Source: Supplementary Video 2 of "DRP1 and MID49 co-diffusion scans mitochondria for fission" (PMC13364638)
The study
DRP1 is a large dynamin-related GTPase already known to be needed for mitochondrial division; it comes from the cytosol and assembles into oligomers on the mitochondrial outer membrane. The authors tag DRP1 in cultured human cells, film it with fast super-resolution microscopy, and test how its behaviour depends on its partner proteins.

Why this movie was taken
It is part of the basic description of DRP1 in unperturbed cells. U2OS cells carry mEGFP inserted by CRISPR–Cas9 at their own DRP1 gene, so the protein is not overexpressed; untagged DRP1 may also be present. Magenta is mEGFP–DRP1; green is mitochondria stained with MitoTracker. No drug or other treatment is described. One panel, two colours overlaid: live 2D structured illumination microscopy, a single z-plane, one frame every 112 ms, about 35 s in total by the printed clock. Scale bar 1 µm.

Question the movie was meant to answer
How does DRP1 at endogenous levels behave on mitochondria over time, and how does this relate to what the mitochondria do?

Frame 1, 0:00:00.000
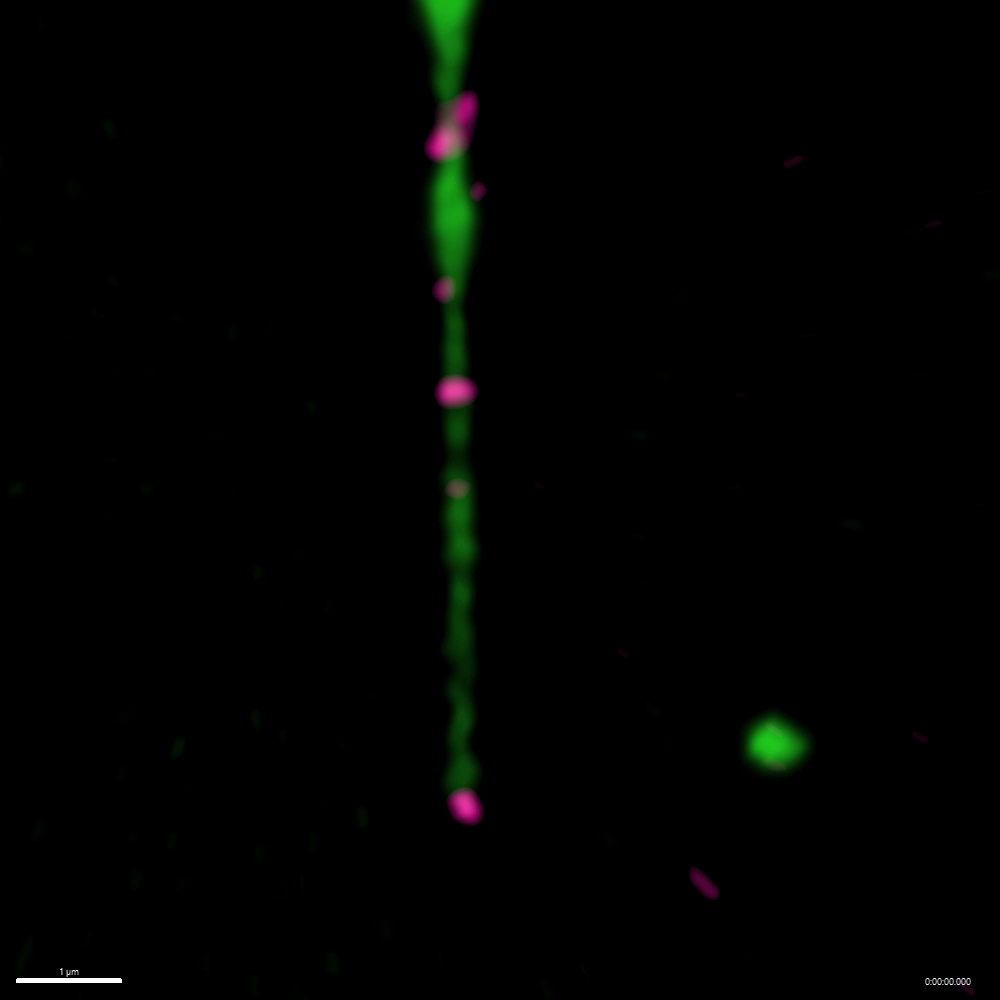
DRP1 has already assembled at several sites along one mitochondrion, while the organelle still appears continuous. DRP1 cycles between the cytosol and the outer membrane, where adaptors such as MFF and MiD49/51 recruit it. Its oligomers can wrap the tubule, and GTP hydrolysis tightens them; ER contacts and actin often help narrow the site beforehand. In other work, many DRP1 assemblies never lead to division, so the movie can show which of these endogenous-level clusters move, grow, merge, disassemble or sever the tubule.

Here the mitochondrion passes from a wider, brighter portion into a long tubule roughly 0.3 µm across, whose weaker MitoTracker signal probably reflects less mitochondrial volume per length. The largest DRP1 assembly, two joined lobes, straddles a narrowing between two swollen segments, the arrangement expected of a constriction site. Another strong cluster spans the thin tubule like a band, though a ring cannot be resolved in one plane. Smaller clusters sit along the sides and at the shoulder where the tubule thins, and one caps the free tip, possibly left from an earlier division. A separate round mitochondrion carries little DRP1, and one elongated DRP1 structure has no stained mitochondrion beside it in this plane; it may be cytosolic or on another organelle.

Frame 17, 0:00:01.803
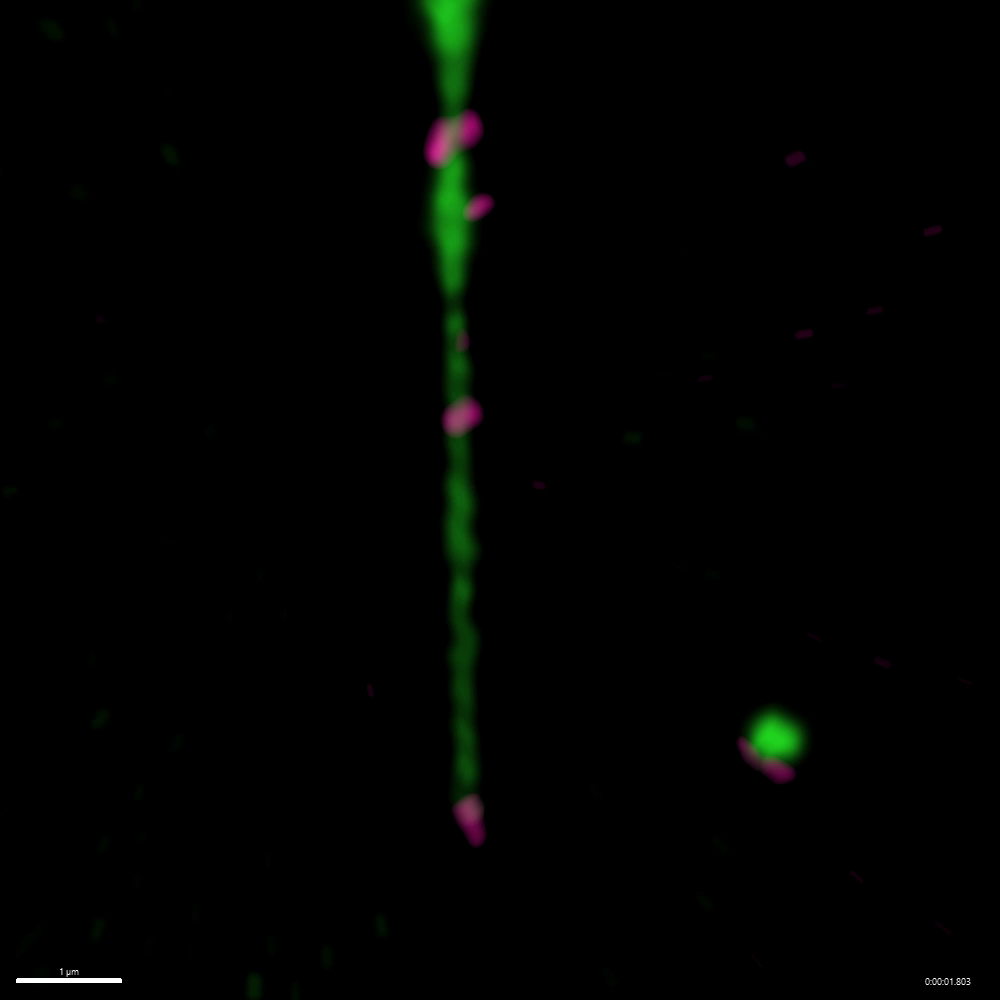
DRP1 is redistributing within two seconds, while the mitochondrion stays continuous. The strong band on the thin tubule travels about 0.25 µm toward the free tip, stretching along the tubule partway. The bulges farther along barely shift, so the assembly is moving relative to the organelle: either it slides as a unit, or it gains subunits on one side and loses them on the other. At the large narrowing, one lobe shifts tipward until the pair lies more squarely across the tubule, probably a rearrangement around the neck.

Smaller assemblies turn over. The mid-tubule cluster fades, the shoulder cluster disappears, and a fainter one appears farther along the tubule, either relocated or new. The shoulder remains narrow without visible DRP1. The cluster beside the swollen segment grows.

DRP1 also accumulates along one edge of the round mitochondrion, by recruitment or by entering the plane. The nearby elongated structure fades in place as this begins, arguing against wholesale transfer.

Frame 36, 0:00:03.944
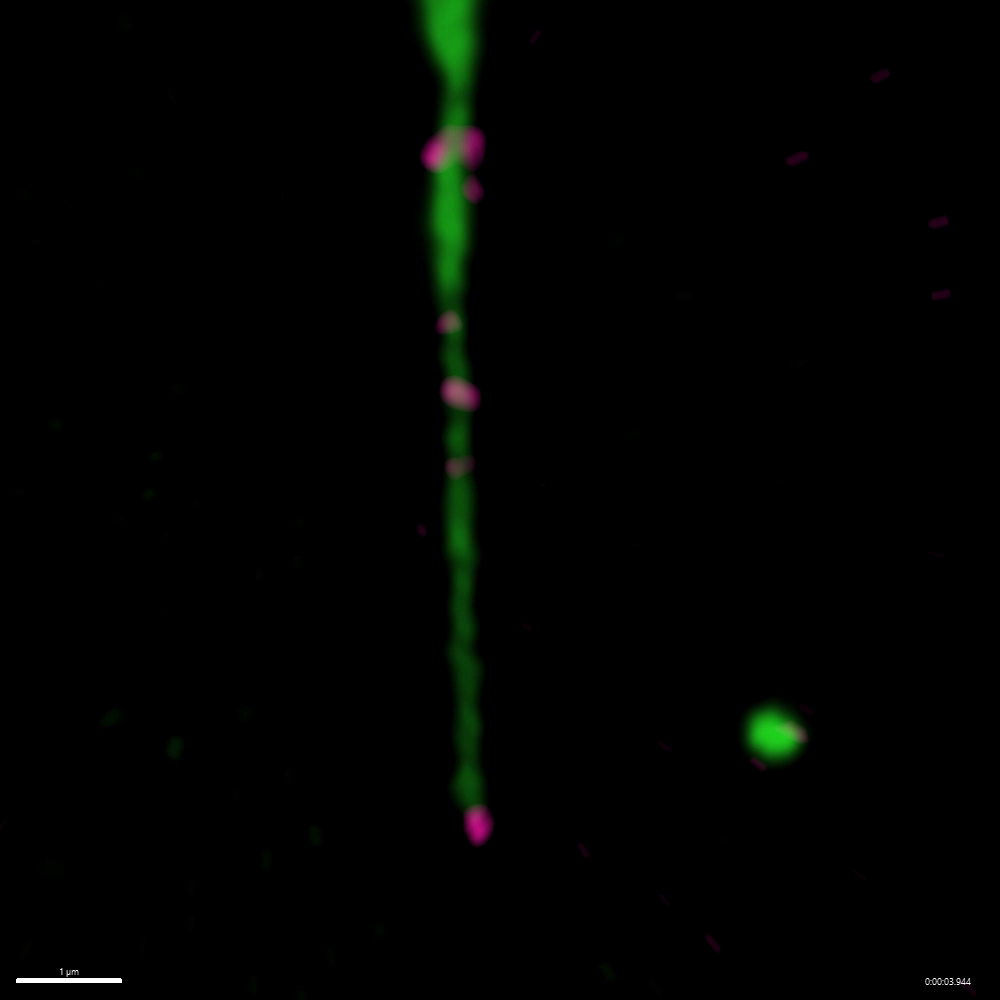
DRP1 assemblies keep exploring the tubule without cutting it. The strong band reverses its earlier course, drifting steadily about 0.2 µm back toward the shoulder, its tilt flipping as it goes. The shoulder itself holds still, so the DRP1 is again moving relative to the organelle. The reversal argues against persistent one-way transport and fits an assembly that slides or remodels back and forth before it is held at a site.

The faint cluster near the shoulder moves about 0.2 µm closer to it and strengthens as it crosses to the tubule's other side, probably by travelling around the membrane. A new cluster appears on the tipward side of the band and persists, well separated from it, so recruitment from the cytosol is likelier than splitting.

At the large narrowing, one lobe swings tipward while the side cluster approaches it, nearly touching; they may merge. The tip cap compacts. The round mitochondrion loses most of its edge DRP1, then gains a small patch on the opposite side, so that contact was brief, though movement through the plane could contribute.

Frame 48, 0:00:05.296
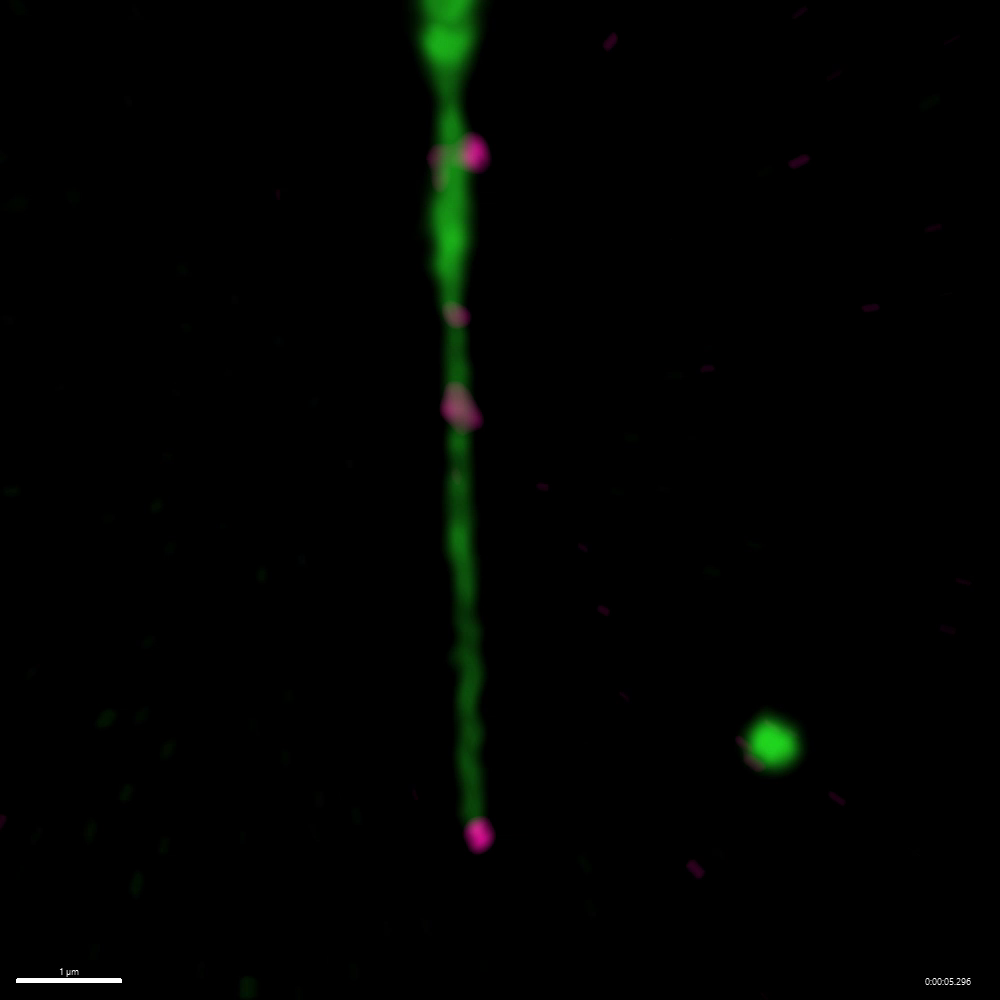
DRP1 is being consolidated at some sites and lost at others, and the mitochondrion remains uncut. At the large assembly, the side cluster closes on the nearer lobe and is no longer separate within half a second, so the two probably merged. That lobe then becomes compact and bright while the opposite lobe dims and stretches along the tubule. Subunits may be shifting across the membrane, or one lobe may be disassembling as the other grows. The thinnest part of the neck now lies beyond the DRP1, away from the tip, so this assembly is not cinching it.

The strong band reverses again, moving about 0.15 µm tipward while elongating and dimming, consistent with loosening rather than constriction. The cluster tipward of it nearly vanishes without division, a short-lived assembly. The shoulder cluster switches sides and edges closer to the shoulder. The tip cap advances about 0.1 µm with the tubule's end, so it is riding there. On the round mitochondrion, one patch fades while an opposite one, already present, strengthens, indicating independent turnover rather than transfer.

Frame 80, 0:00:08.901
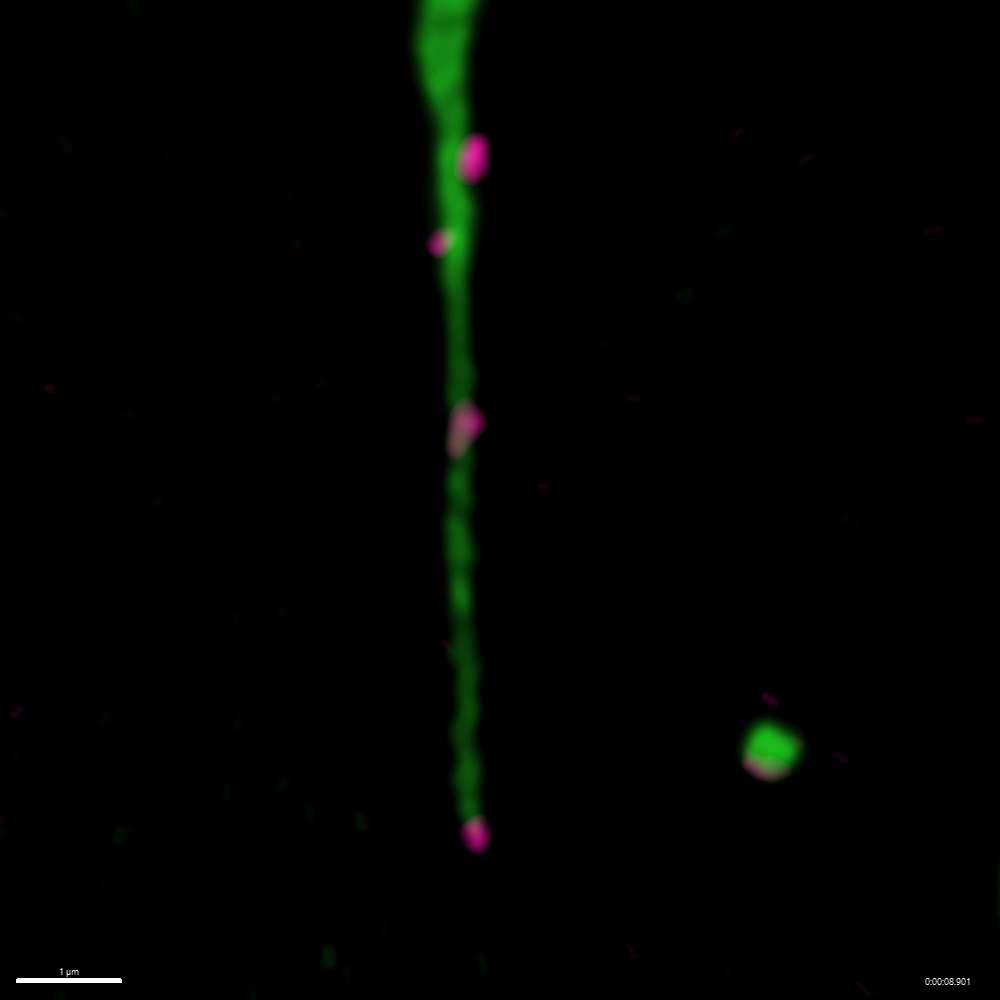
The mitochondrion relaxes a constriction instead of dividing there. The neck beyond the large DRP1 assembly fills out, its MitoTracker signal roughly doubling, while the swollen segment on its tipward side slims, so the matrix probably evens out between them. DRP1 persists through this: the brighter lobe stays on its flank and lengthens along the tubule. The dim opposite lobe separates, slides about 0.7 µm tipward along the swollen segment and compacts, so its earlier stretching was probably the start of departure rather than disassembly.

Farther along, the shoulder cluster stretches into a tilted band across the tubule, then shifts to one side and disappears within about 1.5 s, with no cut. Tipward of the strong band, DRP1 builds up again about 0.3 µm beyond where the faint cluster was fading, so that cluster either slid there or was replaced by fresh recruitment. It then dims and edges toward the band, which extends a tail toward it and brightens as it fades, so the two probably merge.

The tip cap persists. On the round mitochondrion, DRP1 builds on one edge, fades, then appears on the opposite edge.

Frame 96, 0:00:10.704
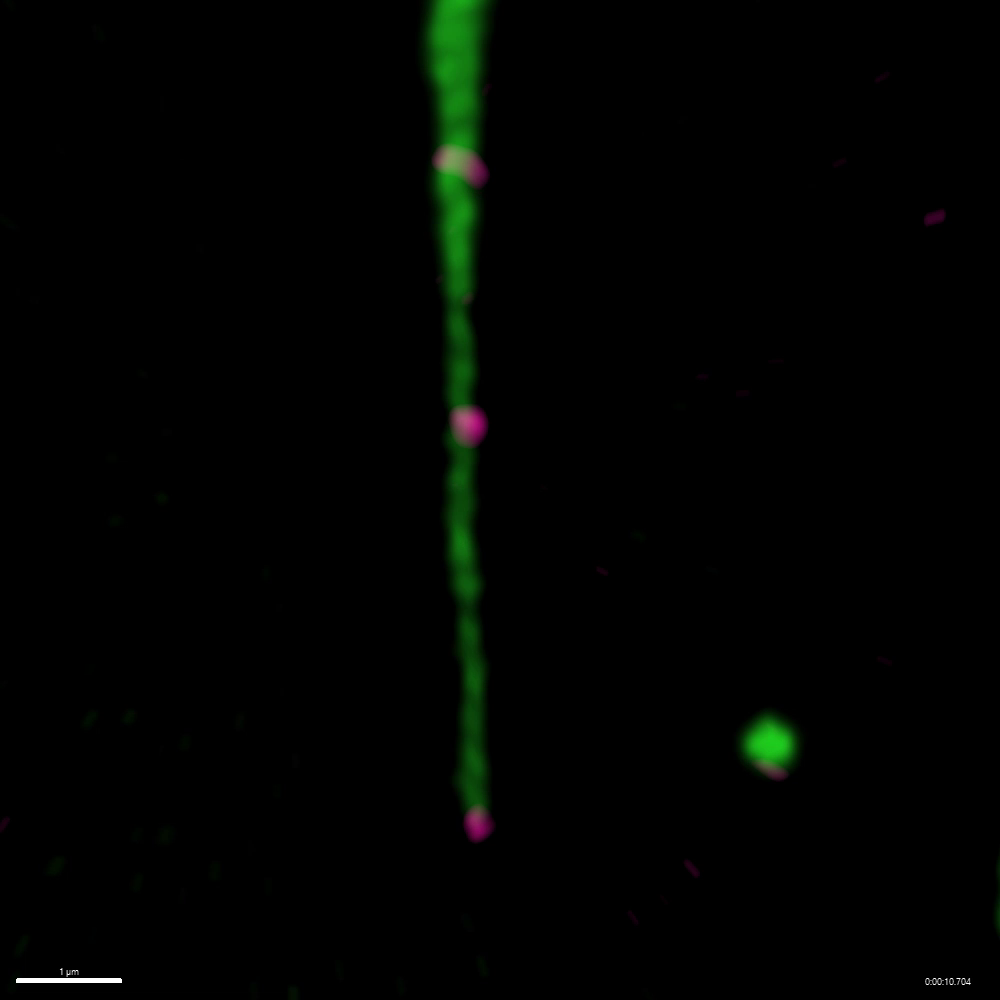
DRP1 changes shape where it already sits, one assembly spreading around the mitochondrion and another compacting, but neither cuts it. The large assembly, confined to one flank, extends across the tubule over about 1.8 s until it spans the full width as a slanted band. Its original side dims as the far side gains signal, so existing subunits probably spread around the outer membrane, perhaps with some exchange from the cytosol. The tubule beneath is no narrower, and even slightly fuller, so spanning the membrane is not yet constricting it; one plane cannot show whether the ring is closed.

The lobe that had slid tipward stays put, then dims and vanishes within a few tenths of a second, consistent with disassembly in place. The mid-tubule assembly draws in its tail and becomes compact and brighter, supporting the merger suggested earlier.

The tip cap retreats about 0.1 µm with the tubule's end, still riding on it, while the round mitochondrion's DRP1 patch shrinks.

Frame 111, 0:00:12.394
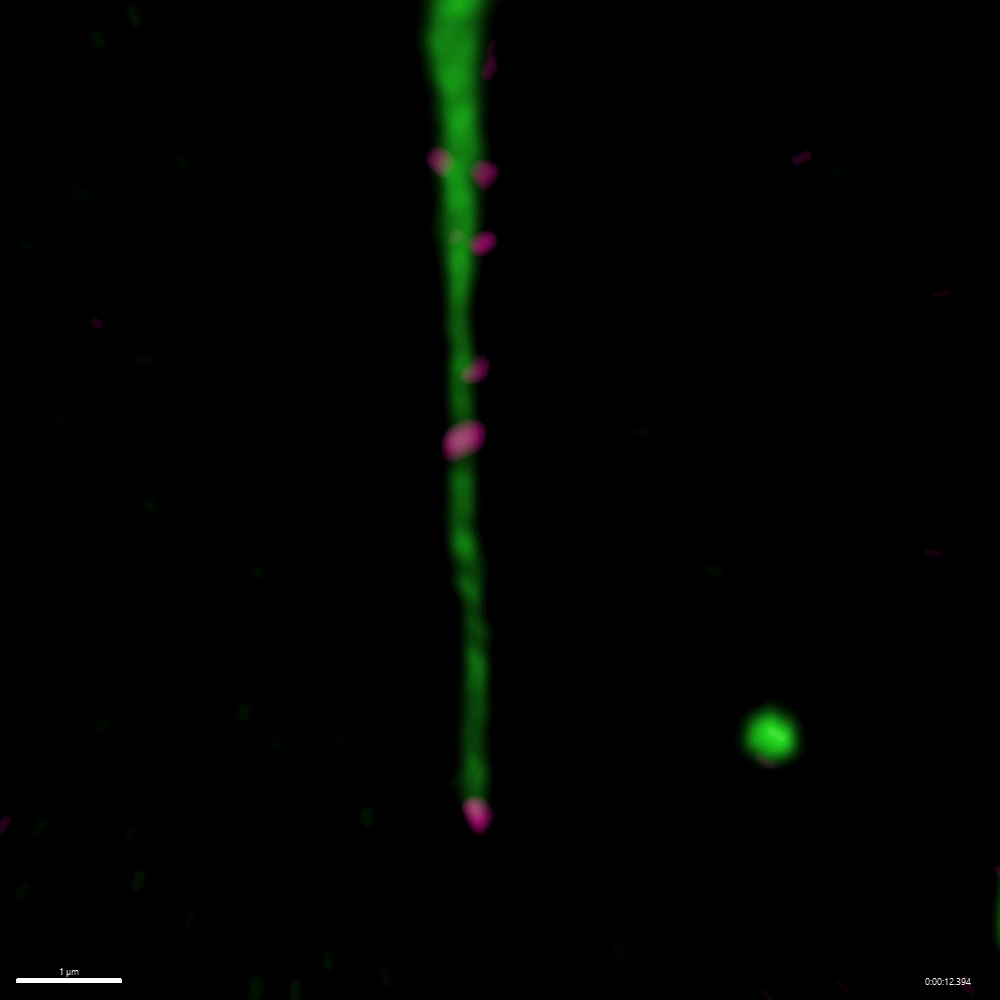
DRP1 is spreading around the tubule at one site, separating into two spots at another and being recruited at new ones, and the mitochondrion still stays whole. The large slanted band loses its middle within about a second, leaving two spots on opposite flanks, roughly 0.4 µm apart. Either the assembly has split, or this plane now cuts through the sides of a ring or arc. The matrix stays full between them, so there is no sign of constriction.

The mid-tubule assembly extends from one flank across the tubule, becoming a tilted band as its centre moves about 0.15 µm tipward. A small cluster appears shoulderward of it, strengthens and drifts away; because it starts separate, recruitment is likelier than shedding.

Another faint cluster forms on the swollen segment, roughly where the departed lobe vanished, perhaps on retained adaptors. In the last few tenths of a second it gives way to a brighter cluster on the opposite flank, by crossing or fresh assembly. The tip cap retreats slightly with the tubule's end.

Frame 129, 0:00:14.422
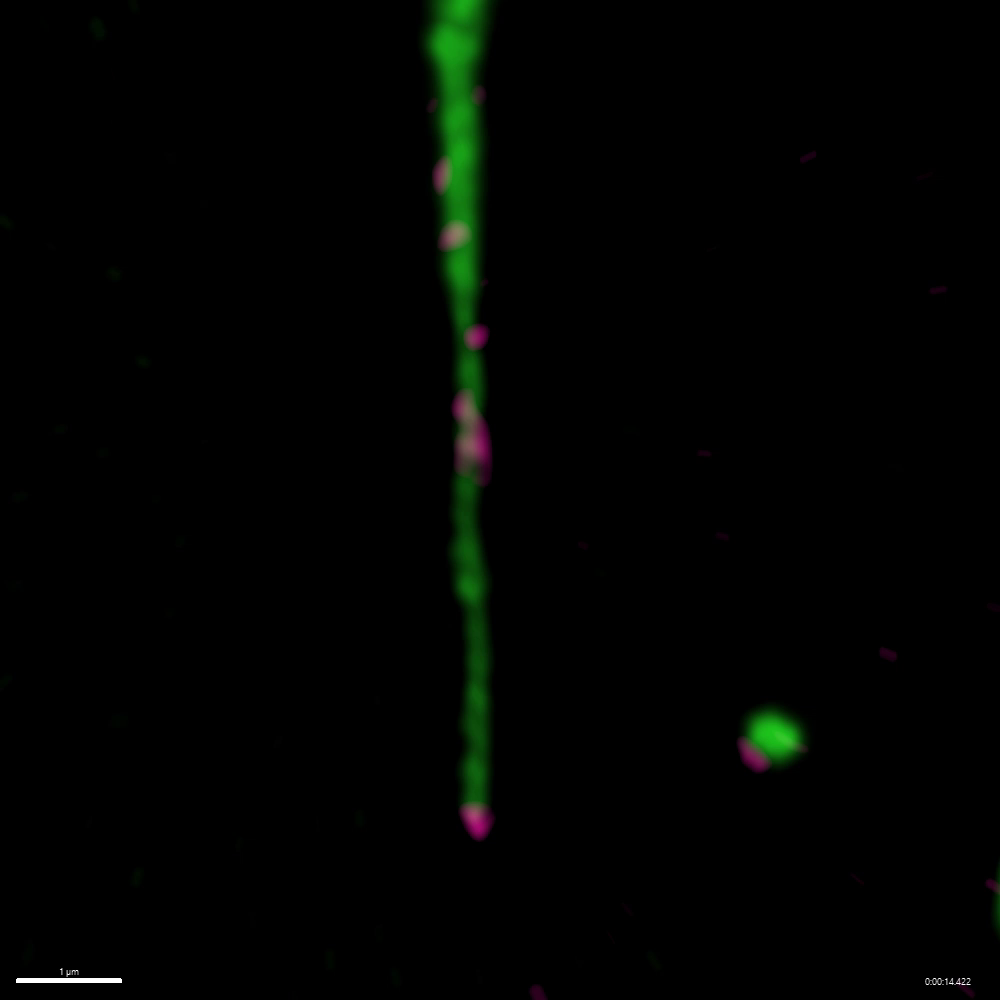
DRP1 assemblies are splitting and exchanging parts along the intact tubule. The small cluster shoulderward of the mid-tubule assembly stretches, then separates into two pieces on opposite flanks. One moves about 0.3 µm toward the shoulder and compacts where the tubule is narrow; the other moves tipward and, within the last few tenths of a second, reaches the mid-tubule assembly. That assembly had compacted into a bright spot, but on contact it spreads to about 0.6 µm along the tubule, so the joined oligomer is probably loosening or rearranging rather than tightening.

Of the two spots from the large band, one fades within about 0.7 s while the other persists, which favours separate assemblies over a stable closed ring seen edge-on. Just tipward, the newer cluster extends across the swollen segment, then abruptly loses its original side, leaving DRP1 on the opposite flank by crossing or unequal turnover. The round mitochondrion steadily gains a patch on one edge, probably by recruitment, and the tip stays capped.

